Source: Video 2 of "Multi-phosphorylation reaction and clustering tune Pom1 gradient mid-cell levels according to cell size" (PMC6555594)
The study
The authors examine how Pom1, a kinase that is concentrated at the poles of rod-shaped Schizosaccharomyces pombe cells and binds the plasma membrane, is distributed along the cell. They use single-molecule imaging, phosphorylation-site mutants, and confocal and TIRF microscopy.

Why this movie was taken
It is one of two example movies of wild-type Pom1 tagged with GFP, filmed at high speed in a living cell. TIRF lights only a thin layer next to the coverslip, so the signal (pale grey to white, brighter means more Pom1-GFP) comes from the cell cortex. Single enlarged view, one channel. Images were taken every 100 ms for 8 s; the clock is printed at top left (0.0 to 8.0 s) and playback is close to real time. Small targets mark Pom1-GFP clusters the authors chose to follow. The thin yellow lines are not labelled; they are probably the cell outline. No scale bar is visible. Whether this copy was corrected for bleaching is not stated.

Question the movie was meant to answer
How do individual Pom1-GFP clusters at the cortex behave over a few seconds, in position, shape, brightness and persistence?

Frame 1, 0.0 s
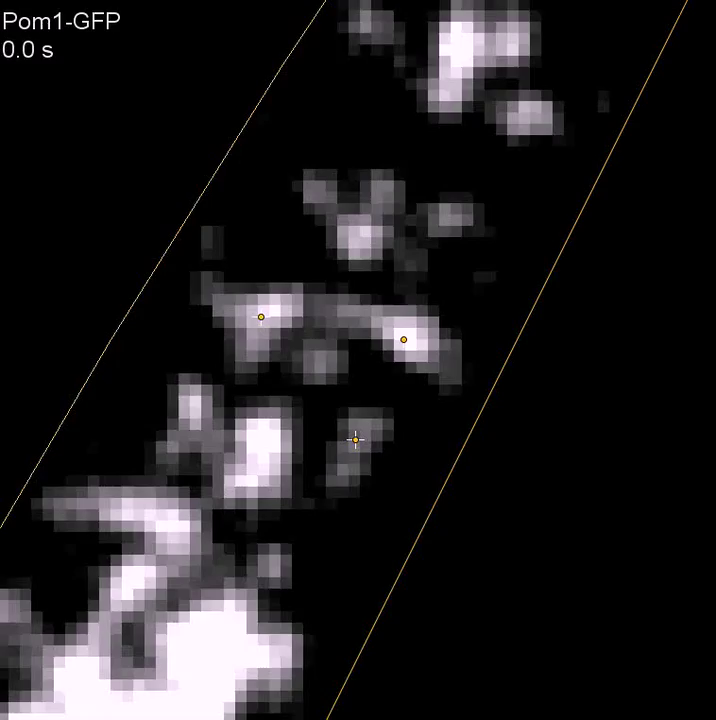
Pom1 is a kinase that fission yeast uses to mark its poles, and here it coats the inner face of the plasma membrane as discrete patches rather than a smooth film. Earlier work showed that Tea4, carried to the poles by microtubules, brings in the PP1 phosphatase Dis2. Dephosphorylated Pom1 binds the membrane there, then diffuses and autophosphorylates, which promotes its detachment (PMC4547846). Another TIRF study instead found preassembled Pom1 clusters that bind and release the cortex as units, more often at the poles and with little lateral movement (PMC6524964). Either way, the resulting gradient restrains Cdr2 at mid-cell, which affects when the cell enters mitosis, and helps position division.

In this thin layer of cortex, Pom1-GFP is densest in a saturated mass at one end of the view, probably toward a pole, where single clusters cannot be separated. Along the cell side it breaks into patches of very unequal brightness, separated by membrane with little detectable signal. Bright patches also lie far from the mass, so the decline is uneven at this instant. The brightness range probably reflects different numbers of Pom1 molecules per cluster. Two of the three marked clusters are bright and joined by a fainter bridge, while the third is dim; the bridge could be a real connection or unresolved neighbours.

One frame cannot show whether clusters diffuse, exchange molecules, merge, or land and leave whole, which is what the next 8 s will test.

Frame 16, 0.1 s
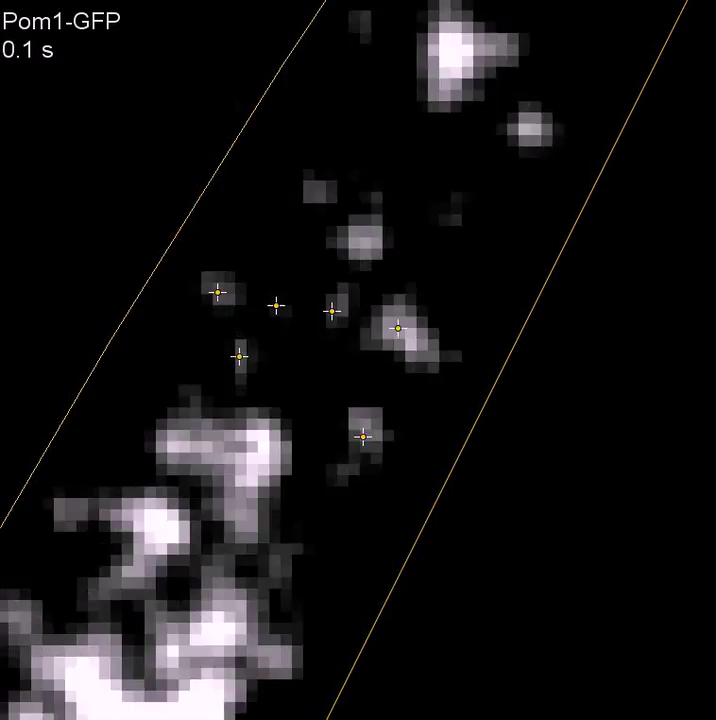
Pom1 clusters at the cortex appear to lose or shed much of their content within a tenth of a second. The marked cluster nearer one cell side was bright and has almost vanished, leaving faint remnants around its former site that the authors now mark separately. This fits fragmentation, with Pom1 dispersing laterally in the membrane, detaching into the cytosol, or both. The bridge to its neighbour has also broken up, so it was not a lasting link. That neighbour persists but is dimmer, while the third marked cluster holds its place and stays dim.

Much of the field dims too, and gaps open in the dense mass, so early bleaching, GFP blinking or a small focus change could contribute. A uniform loss would not explain everything: the large patch nearer the mass has gained arms where signal was weak, suggesting local redistribution. The clipped black level may hide dispersed molecules, so dark membrane need not be free of Pom1.

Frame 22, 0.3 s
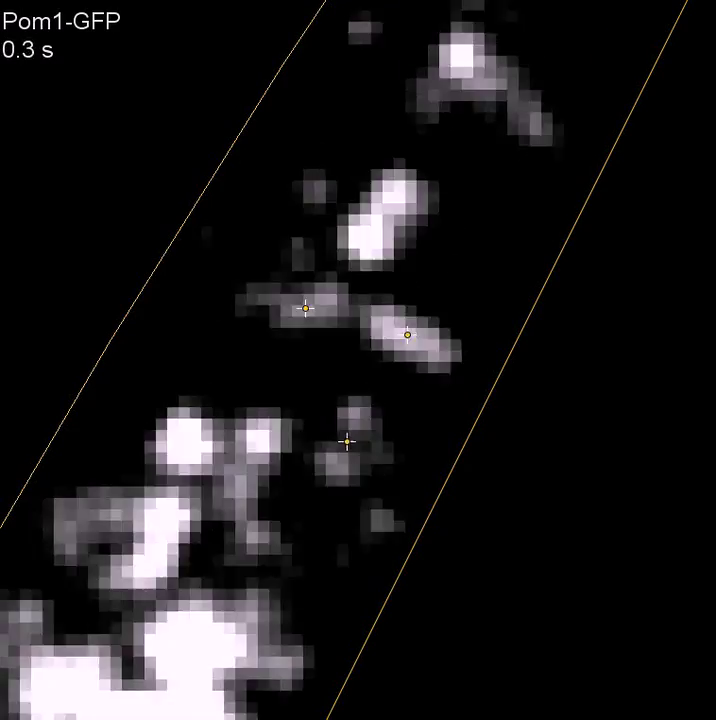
Pom1 clusters are being rebuilt as well as dispersed over this 0.2 s, mostly by a gain between 0.2 and 0.3 s. An unmarked cluster along the cell side fades at first, then within one 100 ms step rises about sixfold in displayed signal to become one of the brightest there, with two lobes. Little neighbouring signal was available to supply it, so Pom1 probably bound from the cytosol or converged from a pool below the display threshold, though blinking or a local change in membrane height could add to the jump.

The scattered remnants are replaced by one dim streak, now tracked as a single cluster. It brightens and almost touches its persistent, elongated neighbour again, consistent with lateral coalescence. The third marked cluster separates into two lobes, and an arched patch nearer the mass resolves into two compact clusters. The mass and all three marked clusters brighten in the same step, raising the field by about a quarter, so a shared change in focus or illumination may contribute. It would not explain the much larger local jump, nor why the cluster farthest from the mass shrinks and extends dim arms.

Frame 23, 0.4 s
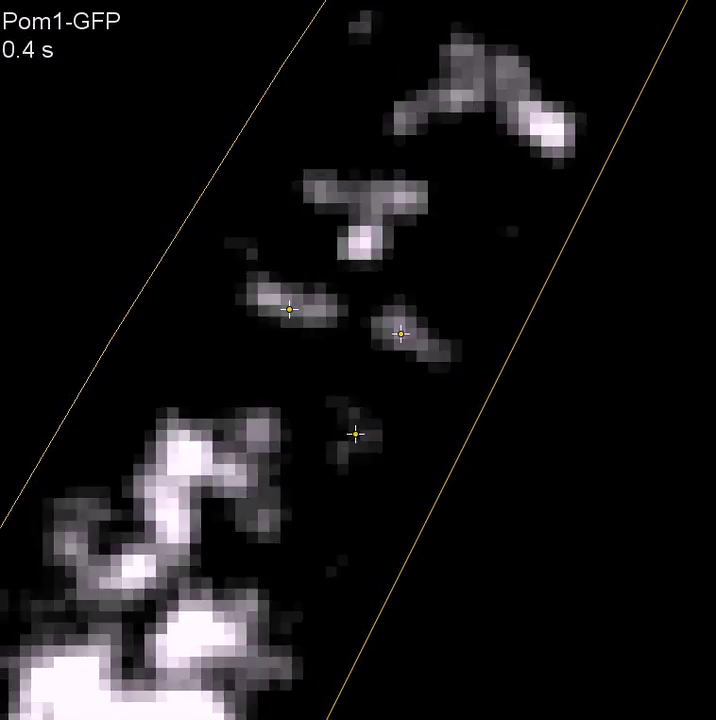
Pom1 keeps redistributing between neighbouring cortical sites, and in this 100 ms loss outweighs gain. The cluster that had just become bright with two lobes is already fading and now joins a dim patch beside it, so its gain was short-lived; lateral spreading, detachment or GFP blinking could each explain this. In the cluster farthest from the mass, the bright core fades while the tip of its dim arm lights up. If the lines are the cell outline, that separation is about a third of the cell width, probably too far for a cluster to move bodily, so local Pom1 recruitment or fluctuation at two sites is more likely.

Nearer the mass, one compact cluster connects with the patch below into a chain while its partner dims. The third marked cluster nearly disappears. The two upper marked clusters separate as one brightens slightly and the other dims, so their earlier near-contact did not lead to coalescence.

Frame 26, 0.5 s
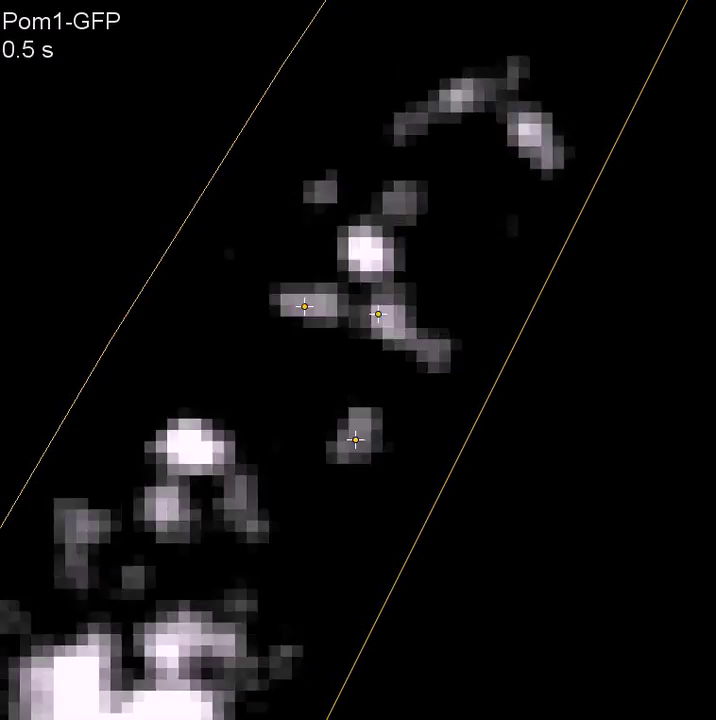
Pom1 connections at the cortex prove as short-lived as the clusters' brightness. The chain nearer the mass breaks within 100 ms: its top cluster stays saturated and compact, the middle dims, and the bright lower end drops to a faint spot. Such unequal loss along one chain argues against its moving bodily; detachment or spreading below the display threshold is more likely, with blinking a possible contributor.

Elsewhere Pom1 signal concentrates. The unmarked cluster above the two upper marked ones loses its connecting arms, leaving two dim spots, while its core brightens, consistent with lateral gathering from the arms or fresh binding from the cytosol. The two upper marked clusters approach again, but partly because one loses its outer end and the other gains signal on its inner side, so a shifting centre need not mean diffusion of the whole cluster.

The third marked cluster reappears at the same site, so its near-disappearance was a dip in detectable signal, not proof that the cluster had dispersed.

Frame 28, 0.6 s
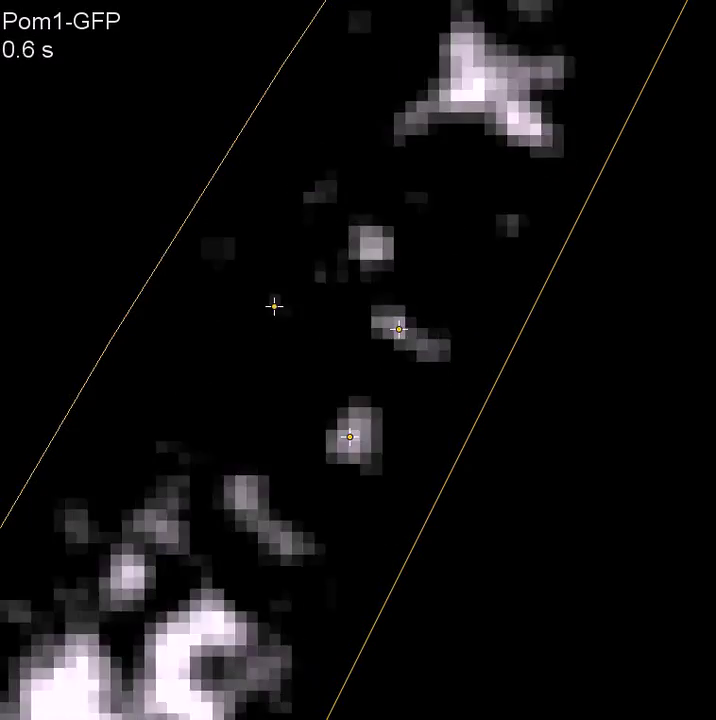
Pom1 can leave a dense cortical cluster abruptly. Nearest the mass, the saturated top cluster of the former chain falls to faint remnants within 100 ms. Its neighbour below dims and extends toward the vacated site, while the dim spot beyond brightens, but these changes look too small to account for the loss. Detachment or spreading below the display threshold is therefore likely. If the cluster held many GFPs, independent blinking is a poor explanation, though photon noise or membrane height could contribute.

Pom1 gains signal elsewhere at the same moment. Farthest from the mass, two separate patches become one bright, branched patch with more total signal, suggesting coalescence plus recruitment from the cytosol or an undetected pool. The third marked cluster also brightens and enlarges in place, confirming its recovery.

Of the two upper marked clusters, one becomes undetectable, so its shifted marker is weak evidence of movement; the other loses its inner side, ending their approach without fusion.

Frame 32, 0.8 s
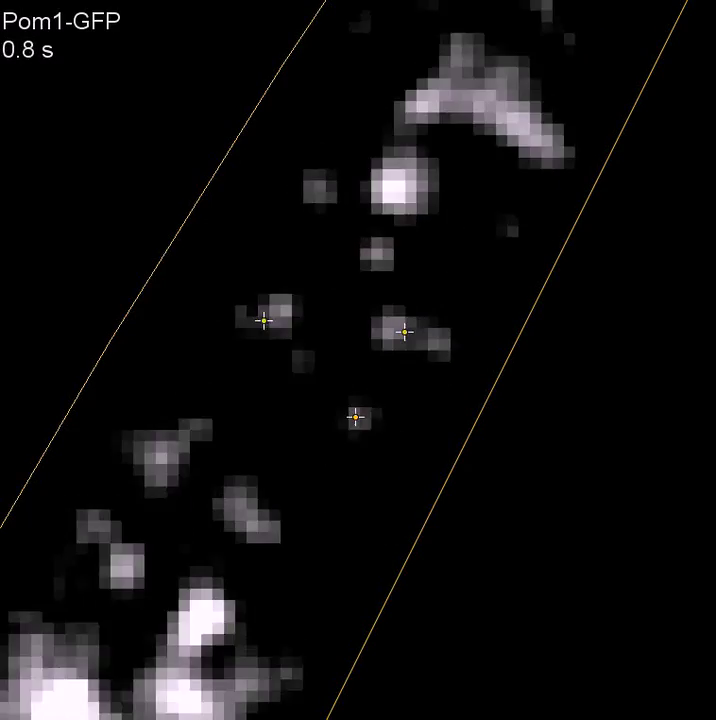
Pom1 builds a dense cluster on sparsely occupied membrane within 200 ms. Between the patch farthest from the mass and the unmarked cluster beside it, where only a trace of Pom1 was detectable, a compact cluster appears and then brightens to saturation over two successive steps with its centre nearly fixed. Both neighbours dim during the first step, so lateral supply is possible. In the second the unmarked cluster partly recovers and the patch shows no matching loss, favouring binding from the cytosol or an undetected pool. Sustained growth makes a single-frame blink unlikely.

Meanwhile the third marked cluster shrinks stepwise to a faint spot almost in place, probably by detachment or spreading. The upper marked cluster that vanished returns near its old site, so Pom1 may have persisted below threshold or rebound there. Its elongated neighbour persists with little change. Nearer the mass, two small spots give way to one broader patch, consistent with coalescence.

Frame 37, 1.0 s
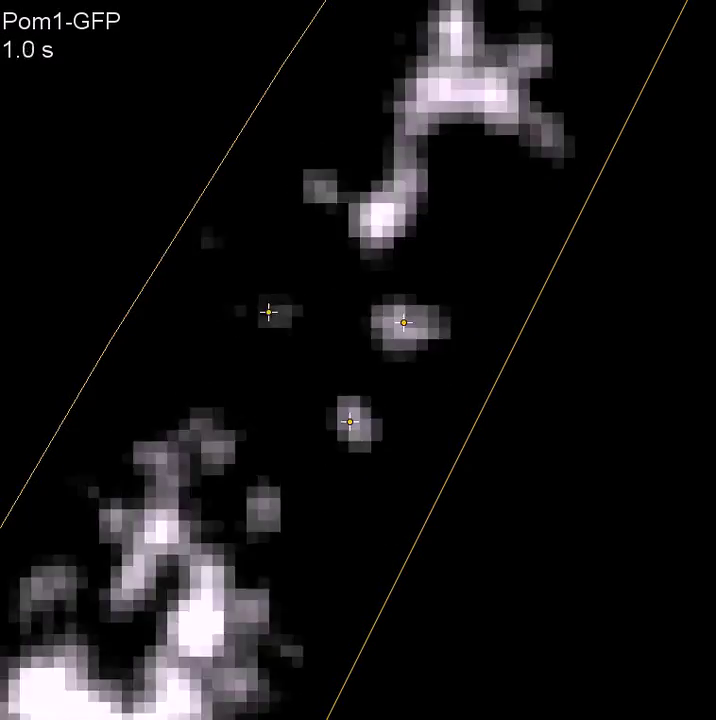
Pom1 links previously separate patches beside the dense mass into one branched network within 100 ms. A bright focus appears on nearly dark membrane between the patch farthest out and the mass, and dim bridges join the neighbours. By 1.0 s the network has gained further signal, although its link to the side patch has already broken. Neighbours do not lose enough to account for this gain, so lateral spreading was probably supplemented by binding from the cytosol or an undetected pool.

The newly built compact cluster persists but shifts toward the mass over both steps, by roughly a tenth of the presumed cell width, leaving a tail to the brightening far patch. Diffusion fits, as does gain on one side with loss on the other.

The third marked cluster vanishes, then returns brighter almost in place, while its elongated neighbour loses and regains its outer end. A small unmarked spot dips simultaneously, so membrane height may contribute. The other upper marked cluster simply fades.

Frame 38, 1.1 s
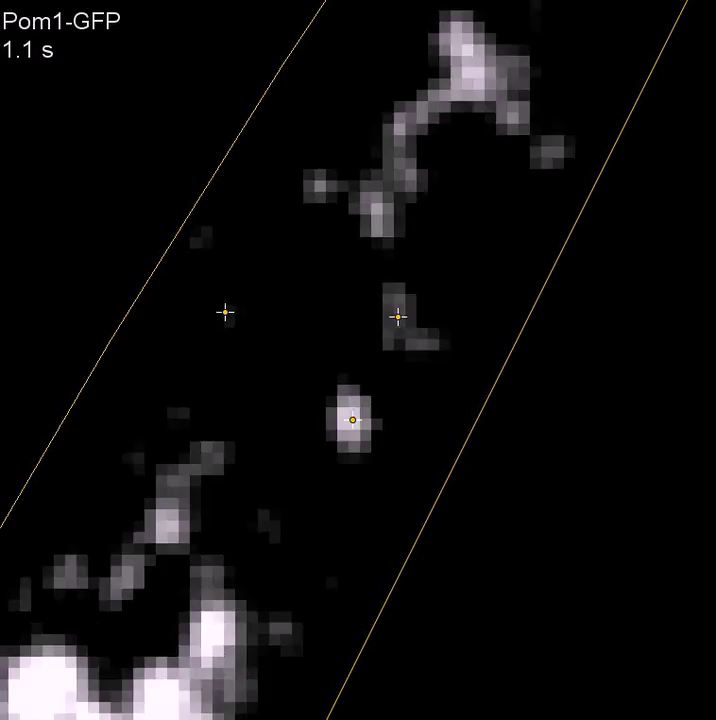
Pom1 loses signal across most of the cortical patches in this 100 ms, so the network beside the dense mass was another brief connection. Its bright focus dims and separates from the saturated patch next to the mass, side arms disappear, and only a thin, faint chain remains. Lateral spreading below the display threshold, detachment, or both would explain this. A change in membrane height or illumination may contribute because the loss is so widespread, but the third marked cluster brightens and grows in place, so Pom1 is probably also binding there.

The recently built compact cluster drops well below saturation after about 0.3 s, while its site and thinning tail to the dimming far patch persist. It therefore loses content faster than position. The elongated marked cluster fades to a bent remnant. The other upper marked cluster is barely detectable, and its marker jumps about an eighth of the presumed cell width onto a faint speck, which is weak evidence of diffusion.

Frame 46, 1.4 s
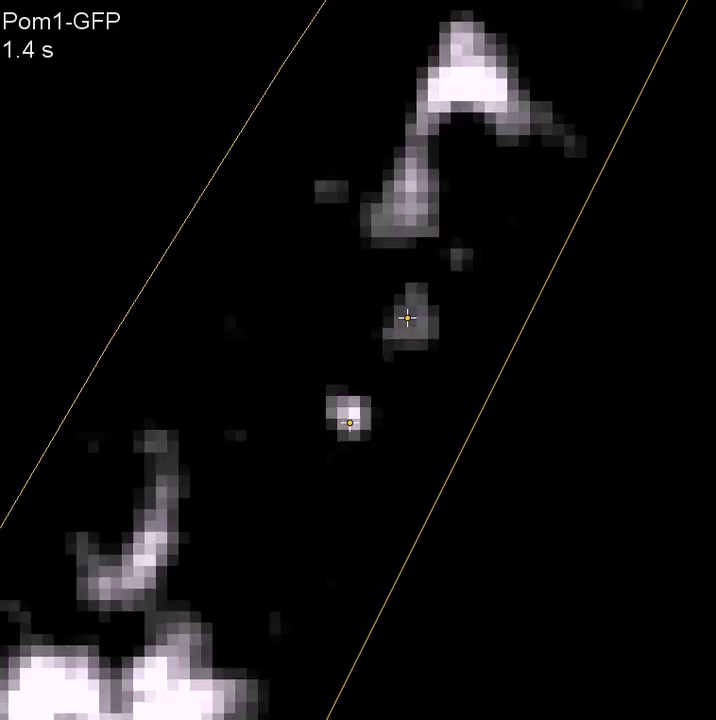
Pom1 rebuilds the network beside the dense mass by 1.2 s, then loses it again within 100 ms. Arms fill in and the chain joins the patch next to the mass as that patch's core dims, consistent with lateral spreading plus recruitment. By 1.3 s only a compact, brighter patch remains, which then stretches into a hook.

Farthest from the mass, Pom1 instead accumulates over successive steps until the patch core saturates, making blinking unlikely. A side spot flares at 1.3 s and collapses as the core makes its last gain, so it may have supplied some Pom1. The recently built cluster rebrightens, shifted back toward this patch, then broadens and dims, so its earlier shift was not sustained directed movement.

One upper marked cluster falls below detection and its track ends by 1.3 s, with detachment or dispersal the likely cause. Its elongated neighbour flickers and remains dim. The third marked cluster shrinks but keeps a bright core almost in place. Because this site was empty at 0.9 s, what has lasted for over a second is a place where Pom1 collects, not necessarily one unbroken cluster.

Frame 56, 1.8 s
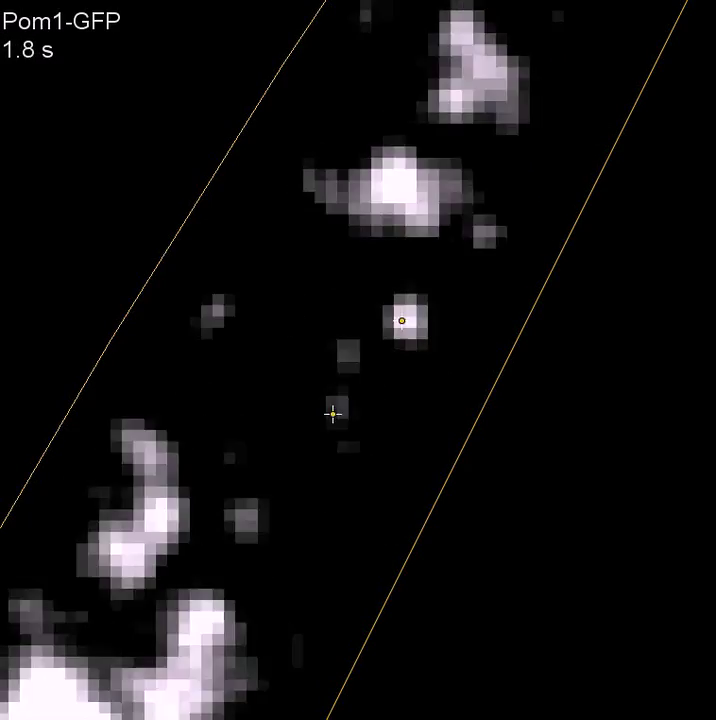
Pom1 content changes in opposite directions in the two marked clusters while both sites stay nearly fixed. The elongated cluster tightens into a compact, almost saturated spot, consistent with gathering from its edges plus recruitment from the cytosol. The third marked cluster peaks at 1.5 s, then drops below detection within 100 ms. A faint streak at 1.7 s and separate specks at 1.8 s are at most a weak return. With no intermediate stage visible, the loss fits detachment, perhaps of the cluster as a unit, or very fast dispersal below the display threshold. The field dims as a whole at 1.6 s, but the close neighbour loses little, so focus or bleaching is unlikely to be the sole cause.

Farther from the mass, the recently built cluster loses its tail and fades to a remnant by 1.7 s, then within 100 ms regains a saturated core with side arms. The far patch, which had split into two limbs and partly left the view, broadens in that same step and the mass brightens too, so neighbours show no matching loss. Binding from the cytosol or an undetected pool is likelier, though membrane height may contribute.

Beside the mass, the hook briefly joins the mass at 1.5 s, detaches and compacts, then becomes two bright lobes with an arm.

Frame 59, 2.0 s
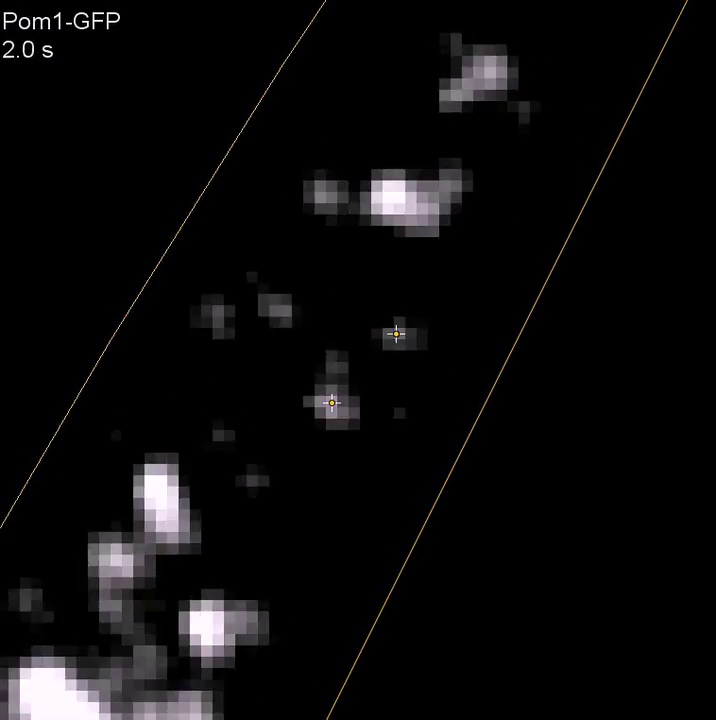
Pom1 fragments at the edge of the dense mass: the thick limb that was continuous with it at 1.8 and 1.9 s loses its stem by 2.0 s, leaving a compact cluster with a dim side lobe. The stem's Pom1 probably detached or spread below the display threshold. Beside it, the two-lobed patch first dims and thins, then its upper arm becomes a short, saturated cluster while the lower lobe stays dim, with a faint tail toward the mass. Gathering from the arm fits, probably helped by recruitment from the cytosol.

The two marked clusters reverse their trends almost in place. The compact one fades over both steps, so compaction did not stabilise it, while the third regains a modest, tighter patch. Its earlier specks therefore marked a trough rather than lasting fragmentation, though rebinding at that site is equally possible.

Farther from the mass, the recently rebuilt cluster shrinks but keeps a bright core; the far patch briefly brightens as two limbs, then fades.

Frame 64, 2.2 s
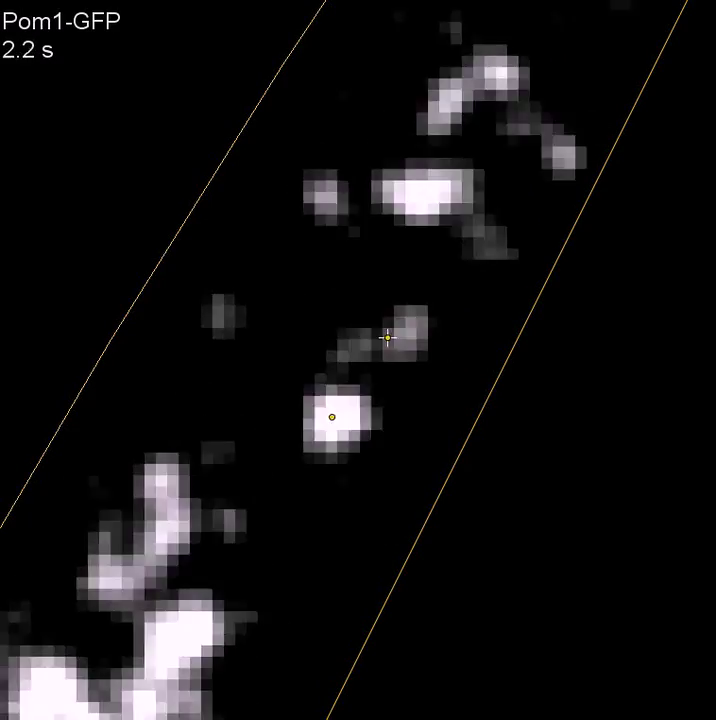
Pom1 rapidly refills sites that had nearly emptied. The third marked cluster first brightens along an arm, then within 100 ms becomes compact and saturated almost in place. Its arm breaks up and may have supplied some Pom1, but too little for the whole gain, so recruitment from the cytosol or an undetected pool is likely. The other marked cluster regains modest signal.

Farther out, the rebuilt unmarked cluster drops to scattered specks at 2.1 s, then returns broad and saturated close to the same site. Clusters nearer the mass brighten during that dip, which argues against a field-wide focus change. Pom1 may have dispersed and rebound, though a local membrane-height change could mimic this. The far patch branches, then resolves into two lobes and a side spot.

Beside the mass, the lower lobe brightens as its tail disappears, before both lobes dim and join. The compact cluster loses its side lobe and reconnects with the mass, so its earlier separation was brief.

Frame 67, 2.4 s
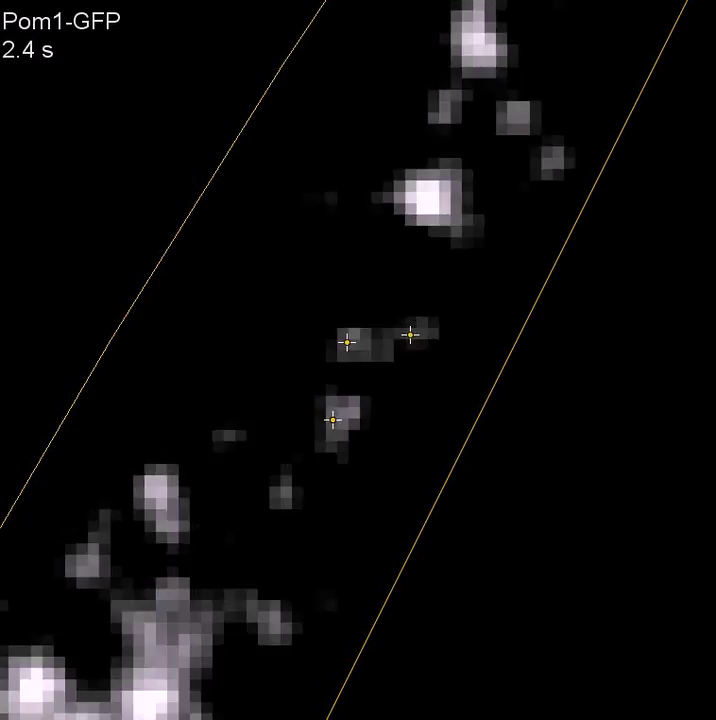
Pom1 leaves a saturated cluster almost as fast as it filled it: the third marked cluster drops to a dim remnant within 100 ms and stays low at 2.4 s, its centre nearly fixed. Faint specks toward the mass could be fragments, but they hold too little signal to account for the loss, so detachment or spreading below the display threshold is likely. The far patch and an upper lobe beside the mass brighten in that same step, arguing against a field-wide cause.

The other marked cluster nearly vanishes, then reappears as two weak pieces. The newly tracked one lies where its arm was at 2.2 s, so it may be a regained site rather than a new cluster.

By 2.4 s loss is broader. The compact cluster rejoined to the mass spreads into a dim, branched patch, and the mass itself loses saturation, so membrane height or illumination may contribute. Farther out, the three-armed far patch breaks into a bright outer cluster and dim spots, while the rebuilt unmarked cluster shrinks but keeps a saturated core.

